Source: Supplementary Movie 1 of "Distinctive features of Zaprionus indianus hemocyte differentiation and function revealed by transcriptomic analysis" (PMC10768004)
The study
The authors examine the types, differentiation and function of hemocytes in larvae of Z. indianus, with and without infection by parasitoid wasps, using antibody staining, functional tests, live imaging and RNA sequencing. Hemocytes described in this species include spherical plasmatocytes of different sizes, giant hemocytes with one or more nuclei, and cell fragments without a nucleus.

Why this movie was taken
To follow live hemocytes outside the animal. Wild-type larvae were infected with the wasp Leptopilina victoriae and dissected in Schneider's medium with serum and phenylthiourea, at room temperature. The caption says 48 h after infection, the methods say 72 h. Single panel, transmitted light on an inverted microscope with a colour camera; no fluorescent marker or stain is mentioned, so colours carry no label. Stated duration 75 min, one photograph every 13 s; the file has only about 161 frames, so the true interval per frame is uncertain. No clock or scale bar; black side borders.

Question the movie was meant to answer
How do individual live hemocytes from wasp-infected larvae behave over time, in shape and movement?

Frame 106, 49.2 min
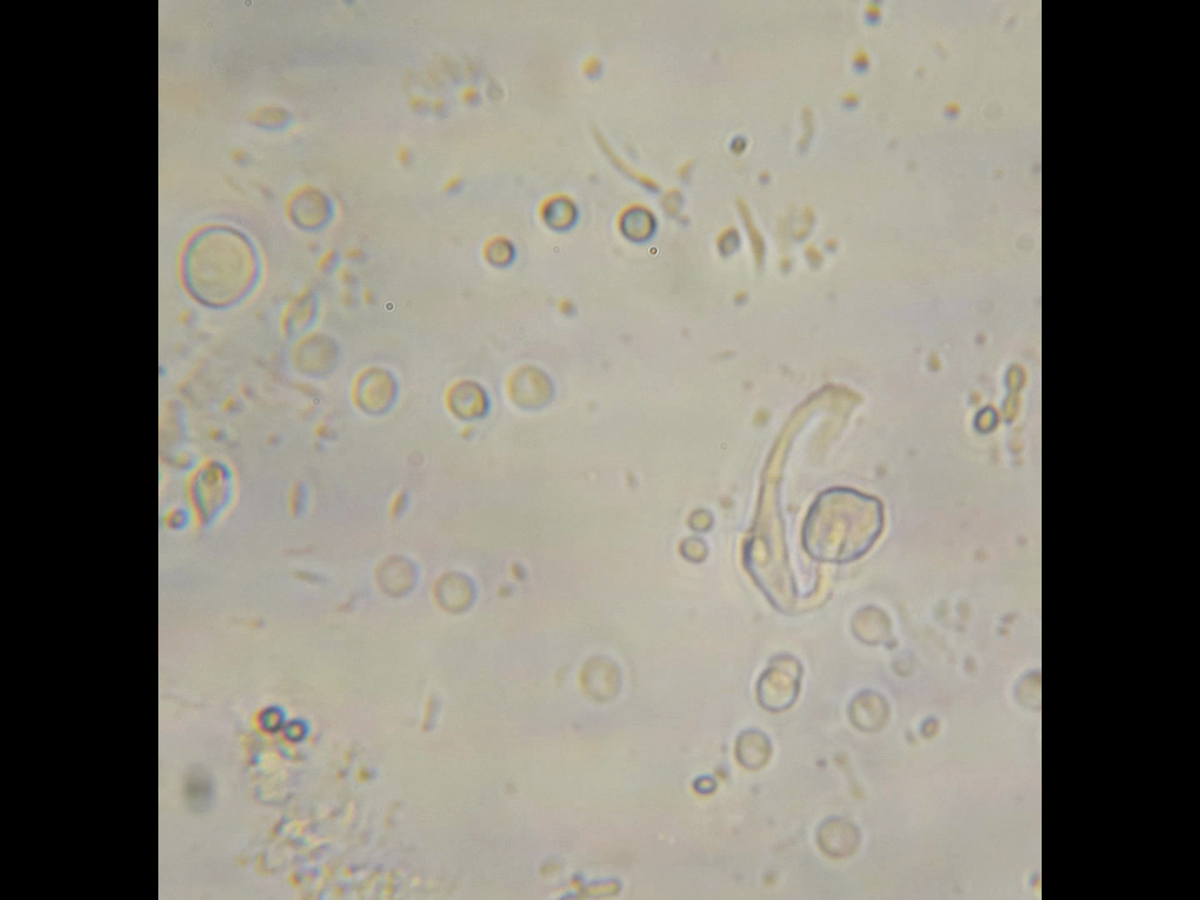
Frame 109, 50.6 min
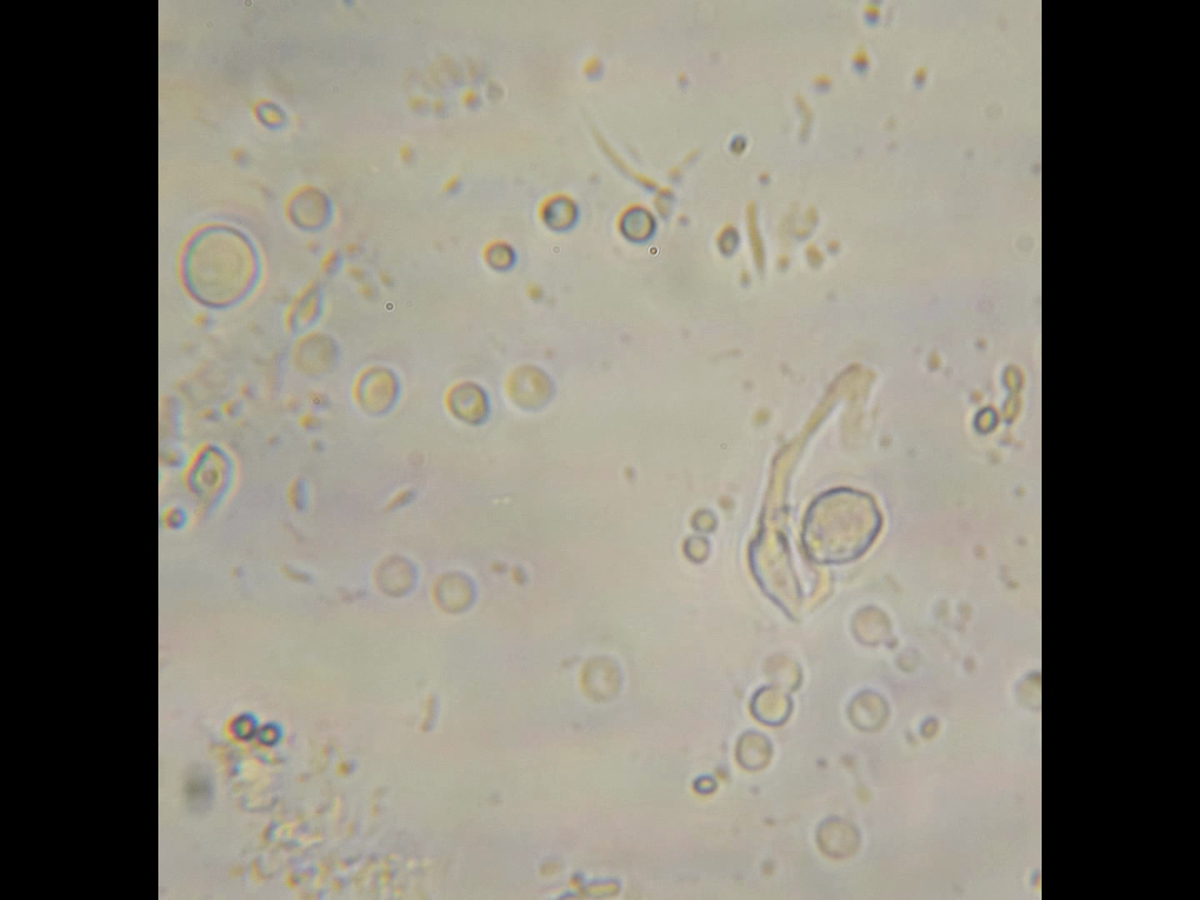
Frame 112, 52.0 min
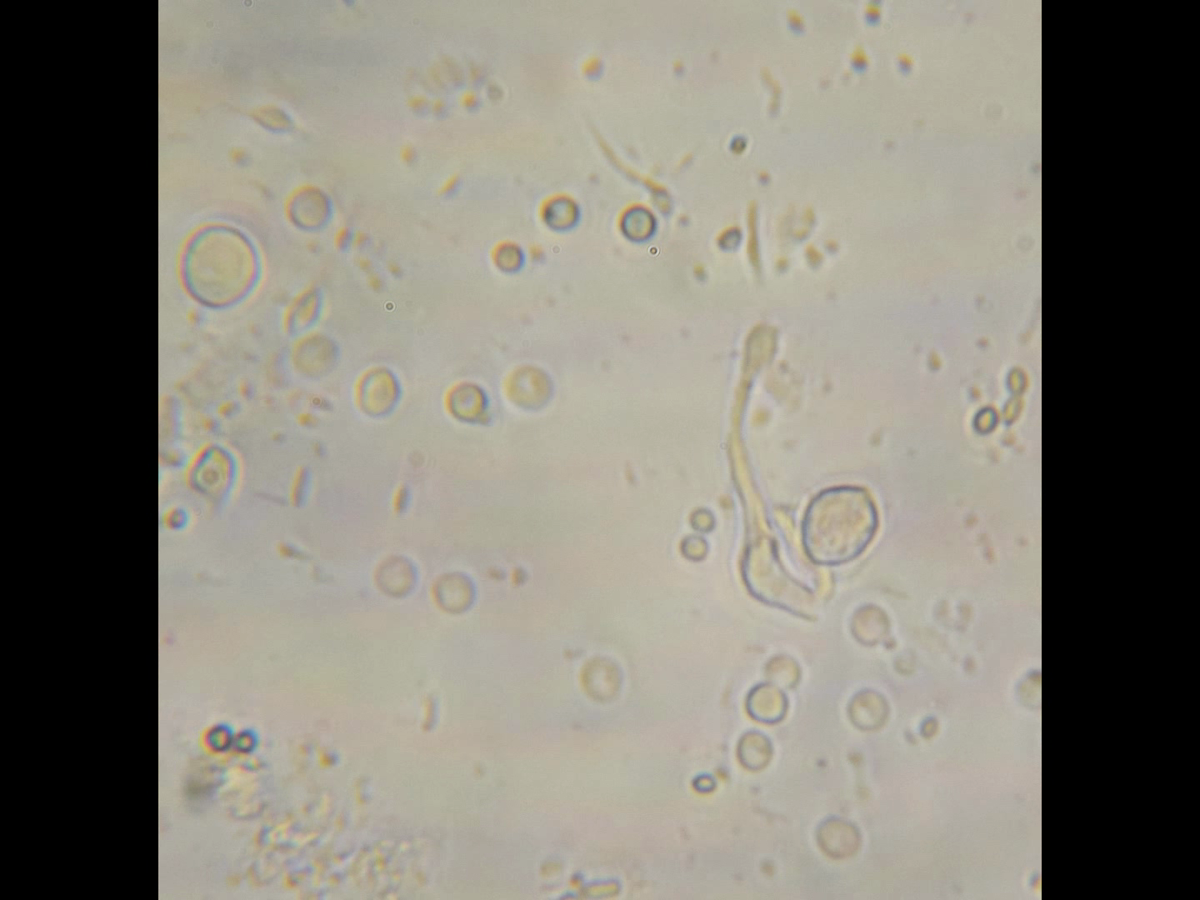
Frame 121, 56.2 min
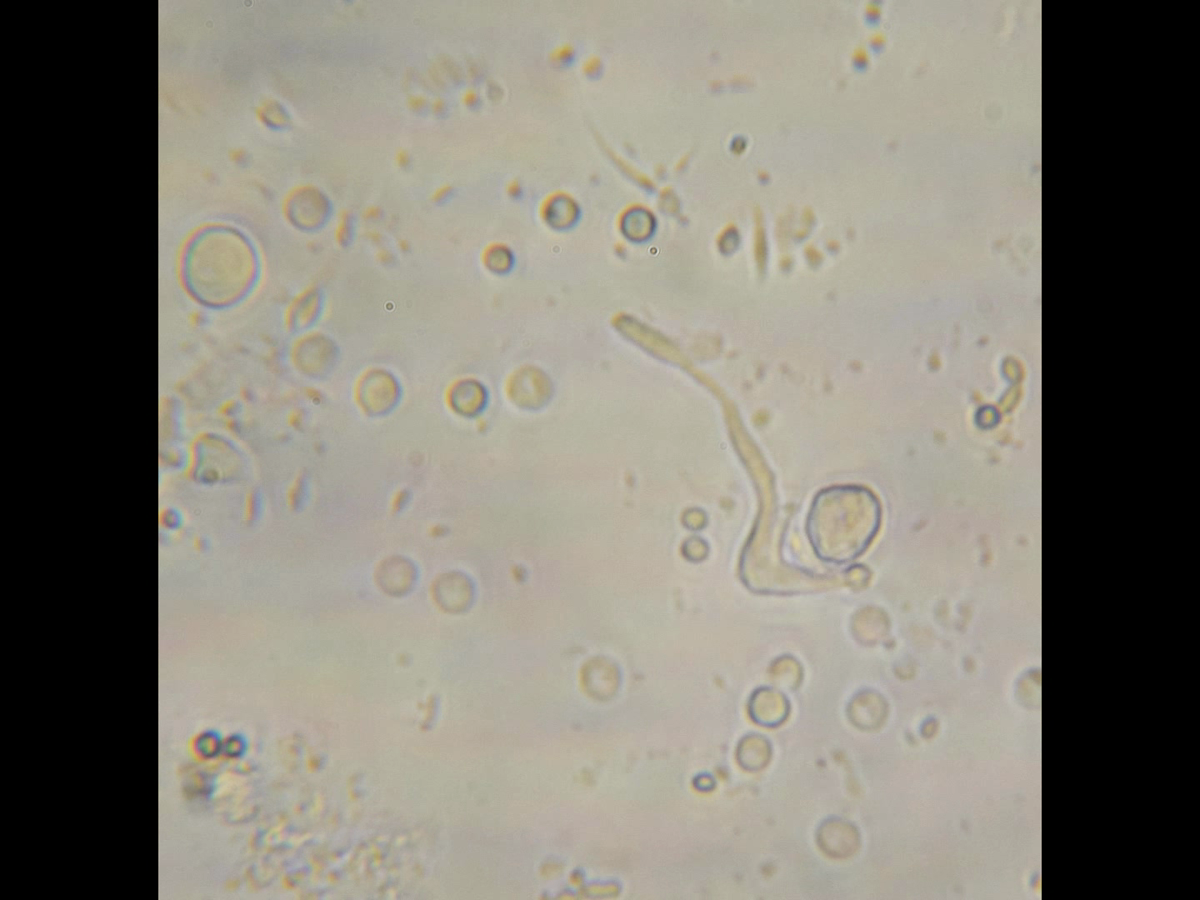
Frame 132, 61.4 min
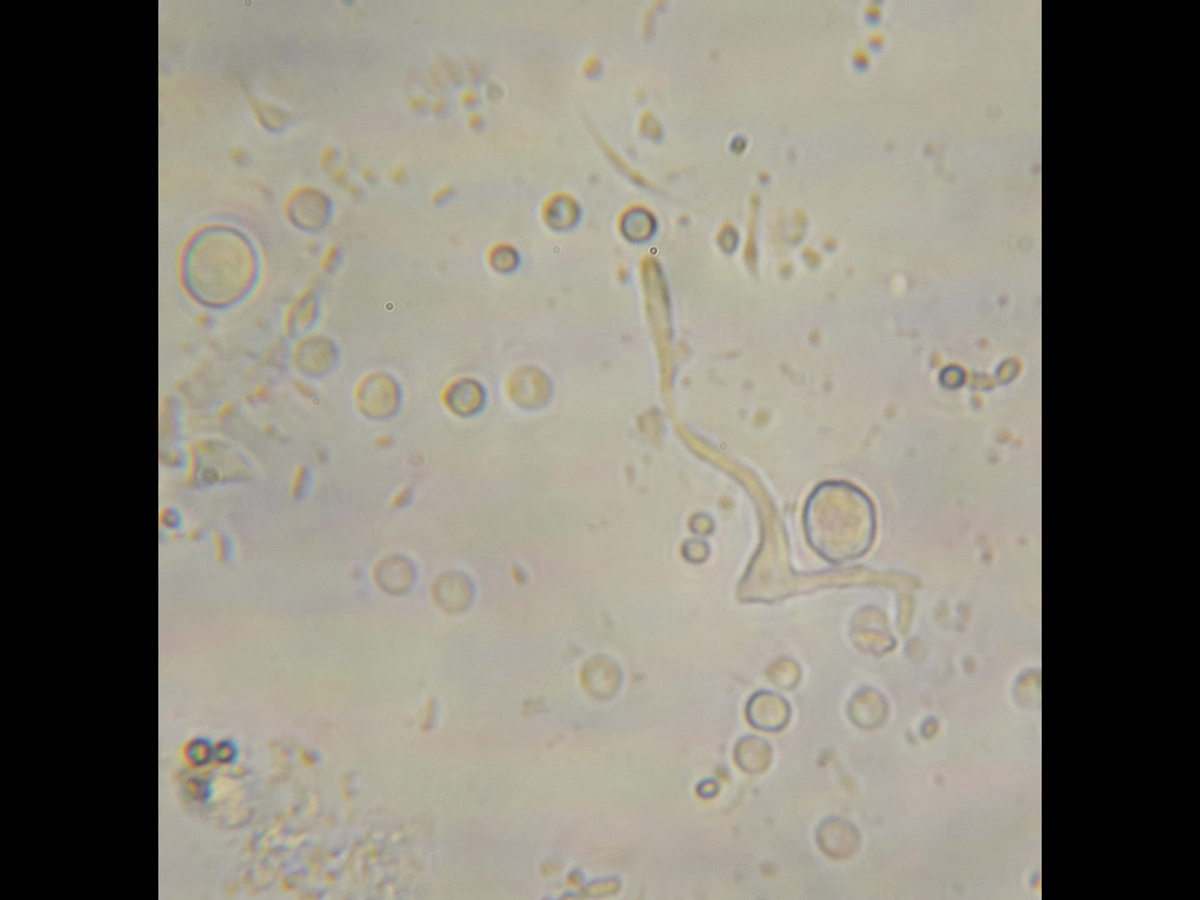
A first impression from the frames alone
The pale flap on the arm may be the source of the free granular body: a candidate shedding event. Frames: the hairpin end shortens into a pale flap (about 48 min) that stays beside the club, near the arm's kink, through about 57 min. A granular body is then seen against the arm at about 58 min, lies beside it at 60-61 min and moves off by 64-66 min. The notes treated flap and body separately. Inference: the flap, already partly separated from the main arm, could have detached as an anucleate fragment. Pinching-off is not seen, and passing debris could lodge there by chance.

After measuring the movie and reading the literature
Pale flap is not the free body's source
A pale flap on one giant fly blood cell's arm was suspected of breaking off as a free granular body, but the flap is still on the arm after the body appears about 100 pixels away, so the body came from elsewhere, perhaps by drifting in.

The question was whether a pale flap on the arm of one transforming giant hemocyte broke away to become a granular body later seen free beside it. Giant hemocytes of this species are known to release pieces without a nucleus, so the idea was reasonable. The film does not support it. First the limits: this is one event in one movie, the body's approach is not seen, its identity cannot be tested without dyes, and no second live movie exists.

Both objects are real. The folded outer end of the arm shortens and thins into a pale flap over frames 98-109 and then rides beside the distal club. The body is absent in frame 124, lies on the shaft in 125 and sits beside the arm in 126. Its later site was as empty as background in 10 of 10 earlier frames, and the same measure rises clearly once it is there.

The decisive point is that flap and body are visible together, about 100 px apart, in 7 of 7 frames from 125 to 131. Flap area went from 908 to 878 to 887 px while a body of 831 px appeared. That meets the first reader's own refutation criterion. Against this, the flap then falls to 622 px by frame 131 while measured body area rises, so loss of a small part cannot be fully excluded; but the body was already complete, and the flap had been shrinking since frame 120. The flap is a remnant by 134, cannot be seen in 135, and a pale web appears at that part of the arm in 136-141. I infer that it flattened back onto the arm.

The body's origin is not settled. Drifting in is my best guess: in 2 of 2 arrivals checked by eye, a bright out-of-focus object is replaced in the next frame by a newly in-focus cell. These were chosen because they were visible, and an automatic count of arrivals failed, so there is no rate. Shedding from the shaft remains possible: the body first appears there and touches the arm at frames 130 and 135, though no bud, neck or lasting thinning was found.

The paper uses this movie only to show round cells becoming elongated, and Figures 2-6 add no stills from it. Pinching-off of projections has been filmed in other drosophilids (PMC5687758); nothing comparable is visible here. The flap-shedding claim should be dropped, and nothing new is left.

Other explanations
1. The whole flap became the body: about 2%. Both are visible in 7 of 7 frames, 125-131; this is the reader's own refuting criterion.
2. Part of the flap became the body: about 4%. For: flap area falls about 30% over frames 124-131. Against: it changes only from 908 to 878 to 887 px as an 831 px body appears about 100 px away. Area scatter of about 10% and the missing depth leave small losses undetected.
3. The body was shed from the shaft where it first appears: about 22%. For: it is first seen on the shaft, stays close for about ten frames, and touches or seems linked at frames 130 and 135. Against: no bud or neck in 121-124 and no lasting thinning at one fixed row, a weak test on a moving arm; arm volume was not measured.
4. The body was hidden under the arm and uncovered: about 7%. Against: it is about 35 px across by eye, wider than the roughly 15 px arm, and its later site was empty in 115-124. Hiding below focus is not excluded.
5. Image artefact: excluded; the body persists and moves over tens of frames.

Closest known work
Nearest: PMC5687758 (opened). Live imaging in Drosophila falleni and D. phalerata; on several occasions a projection of a nucleated type-I nematocyte pinched off, proposed to form an anucleate type-II nematocyte that keeps moving. Same: the idea of arm-derived anucleate fragments. Differs: there pinching was seen; here none is seen and the flap stays on the arm. Left as new here: nothing established.
PMC10768004 (source, opened): states fragment release from earlier work, not in this movie.
PMC4479215 (keyword passages only): long single-nucleus nematocytes in Z. indianus; no match for 'fragment' or 'anucle'.
PMC11011451 (keyword passages only): mentions anucleated fragments in related species as background.
The source's ref. 11, the primary report in Z. indianus, was not found in my searches and not read.

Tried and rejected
Global-mask tracking of the body failed after frame 127. A texture-based body area merged with the arm and was discarded. A search for bright defocused objects gave many hits at cell and arm edges, so its count is not used. A census of new persistent objects gave 429 detections, repeated over frames and mixed with moving objects, so it gives no arrival rate. Box brightness in frame 125 did not show whether the body lay above focus. My earlier argument that the arm swung across the body's place without exposing it was replaced by the measured empty site.

